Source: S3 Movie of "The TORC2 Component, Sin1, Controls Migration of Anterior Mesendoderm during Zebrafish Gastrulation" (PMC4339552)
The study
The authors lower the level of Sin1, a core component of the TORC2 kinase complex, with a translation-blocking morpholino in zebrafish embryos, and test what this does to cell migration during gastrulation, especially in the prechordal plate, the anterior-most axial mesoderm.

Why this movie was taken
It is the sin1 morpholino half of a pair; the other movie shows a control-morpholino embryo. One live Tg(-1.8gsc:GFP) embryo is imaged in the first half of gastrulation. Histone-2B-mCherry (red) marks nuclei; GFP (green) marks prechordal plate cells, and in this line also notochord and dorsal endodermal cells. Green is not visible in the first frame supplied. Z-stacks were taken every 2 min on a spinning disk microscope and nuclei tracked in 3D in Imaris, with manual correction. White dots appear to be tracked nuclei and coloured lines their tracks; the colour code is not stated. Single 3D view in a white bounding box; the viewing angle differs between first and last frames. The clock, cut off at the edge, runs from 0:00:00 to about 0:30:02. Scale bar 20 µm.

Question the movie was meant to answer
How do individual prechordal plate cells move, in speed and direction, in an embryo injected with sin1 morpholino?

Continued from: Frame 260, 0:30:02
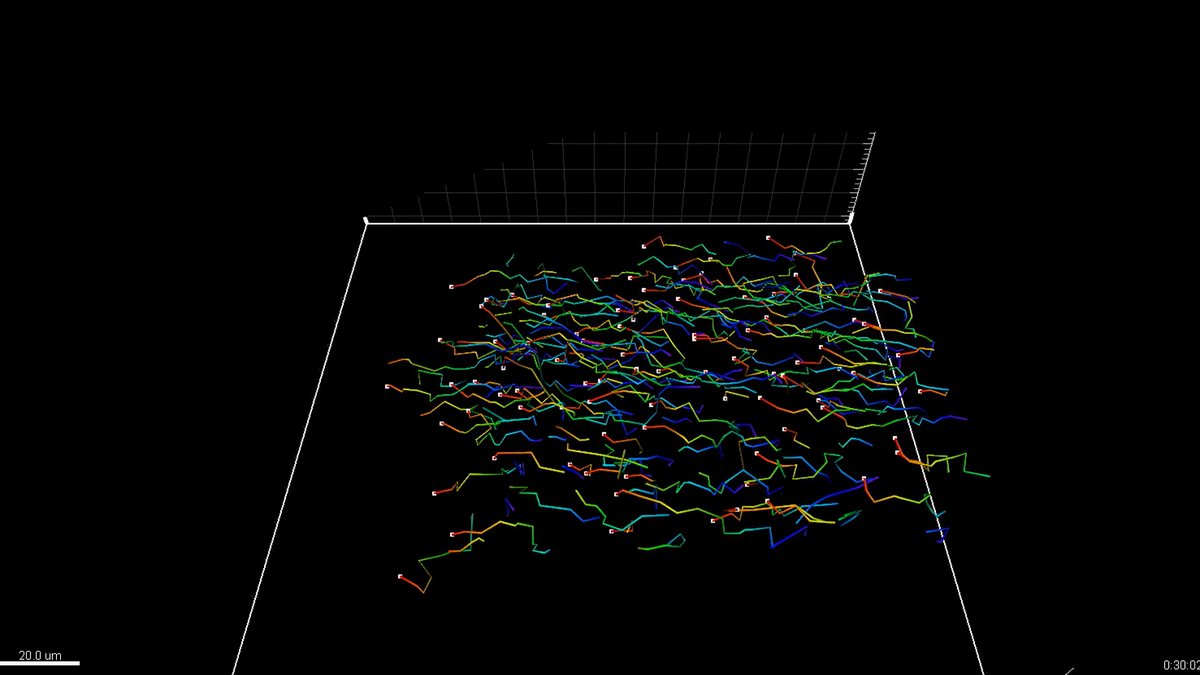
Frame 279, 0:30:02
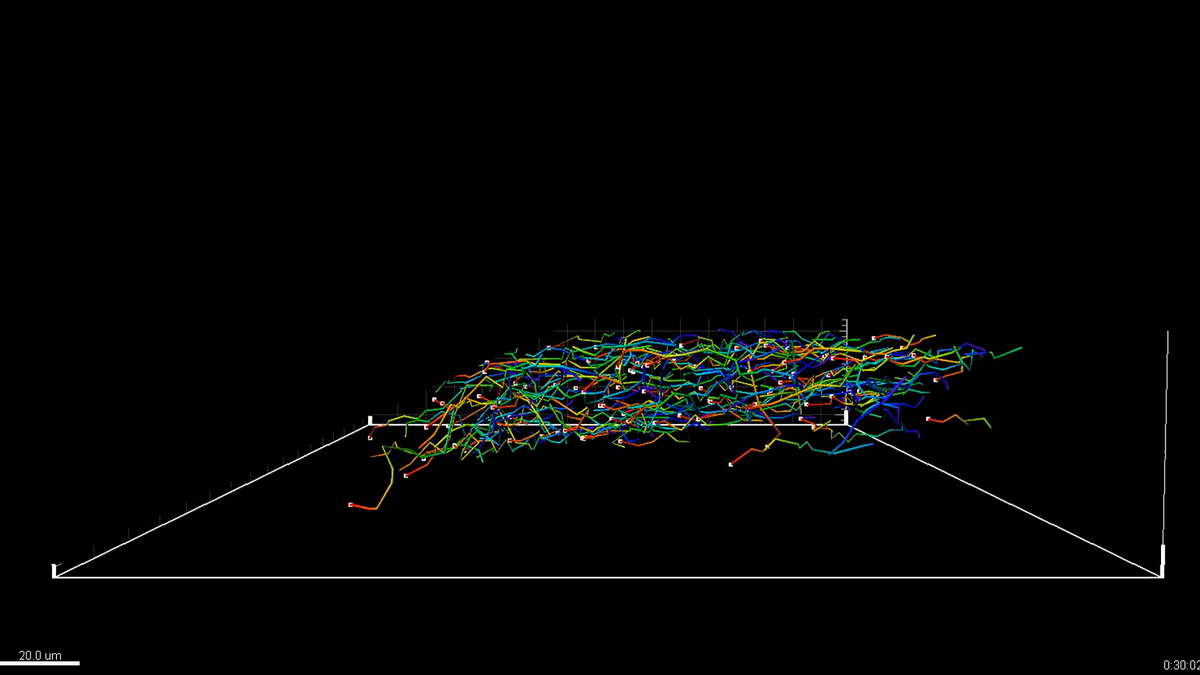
The sin1-morphant cells have not migrated further: the clock stays at 0:30:02, and the finished tracks swing to almost edge-on. With the labelled tissue hidden, the paths collapse into a band much longer than it is thick, several tiers deep. This partly restores the broad, layered arrangement I had withdrawn as too strong. Most paths still run lengthwise through the band's thickness, so the cells mainly advanced within the layer.

Paths throughout the band dip gently in depth, about 7° on average and slightly more in their latest segments, so part of the shared slant seen from above was movement in depth. At the front, recent segments bend away more steeply, many sloping together. These cells probably followed the curved surface of the yolk as they advanced, though perspective exaggerates the slope. The band's own sloping upper front edge is weaker evidence, because it lies close to the straight cut through the displayed volume, which may have trimmed paths there.

A few lower-flank paths lie apart from the main layer, and one long early segment now looks steep. That could be a cell changing level or a linking error. The control is still needed to judge Sin1's effect.

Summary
During zebrafish gastrulation, internalised prechordal plate cells normally crawl as a cohesive group toward the animal pole, using actin-rich protrusions for traction and E-cadherin contacts to stay together and oriented. TORC2, which needs Sin1 (PMC8291397), can feed into actin control. At 0:00:00, tilting the still volume shows the tracked cells several tiers deep. By 0:04:01 gsc:GFP is displayed and many tracked cells lie within its domain, though notochord or endoderm remain possible. Most share a heading toward the GFP-negative edge, probably the animal pole. From 0:04:01 to 0:28:02 they advance as a loose stream, a typical cell making about 1.2 µm/min of net progress in projection. They zigzag, pause and sometimes hook, especially on the lower flank, and from about 0:20:01 the whole stream slants together. Bright nuclei ahead shift slightly toward the group, arguing against whole-field drift. The last step, to 0:30:02, is the largest and best aligned. The full tracks run roughly parallel through the depth of the layer, so directional information still reaches most Sin1-lowered cells.

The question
Answered for this embryo, in projection. Individual sin1-morphant cells keep moving, mostly in one shared direction, but slowly and along crooked paths: among cells followed for at least 10 min, path speed is about 1.5 µm/min, net speed about 1.2 µm/min, and net displacement about 0.8 of path length. The same measurement on the paired control-morpholino movie gives about 2.3–2.4 and 2.1 µm/min, and 0.96; its tracks are longer, straighter and more nearly parallel. In the study's whole-embryo pair, the morphant prechordal plate front also advances only about 0.6 times as far as the control's in 3 h. This fits a loss of both speed and persistence, with the general heading kept. The edge-on view at 0:30:02 shows that heading through several tiers. These are my estimates from projected positions in one embryo of each kind; tracking breaks, linking errors and perspective affect them. Cell identity is uncertain where gsc:GFP is weak, and knockdown strength and rescue are not shown.

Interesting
1. One H2B-mCherry nucleus near the lower front is fragmented from about 0:14 and is still several bodies at 0:30:02; a track runs with it until 0:20:01. The cell is probably apoptotic (moderate confidence). This could reflect reduced TORC2–Akt survival signalling, morpholino toxicity or chance. Count active caspase-3 cells in controls, p53-deficient morphants, sin1 mutants and rescued embryos.

2. Lower-flank cells switch between hooked, stalled and forward movement, suggesting changing traction or contacts rather than a fixed defect (low confidence, given linking errors). Normal mesendoderm cells also alternate actin-driven runs with blebbing tumbles (PMC5010735), so Sin1 loss might shift that balance. Image membrane and actin reporters in mosaic embryos, and transplant morphant cells into wild-type hosts to test whether the behaviour is cell-autonomous.

3. Bright nuclei ahead move about 5 µm toward the stream over the 30 min, mainly between 0:04 and 0:20, while leading paths bend out of the layer. The nuclei may be epiblast pulled by the advancing mesendoderm, as other zebrafish work suggests (PMC12227548), and the leading cells may follow the yolk's curvature (moderate to low confidence). Track both layers and the yolk surface in 3D with layer markers and correction for embryo drift, in controls as well as morphants.

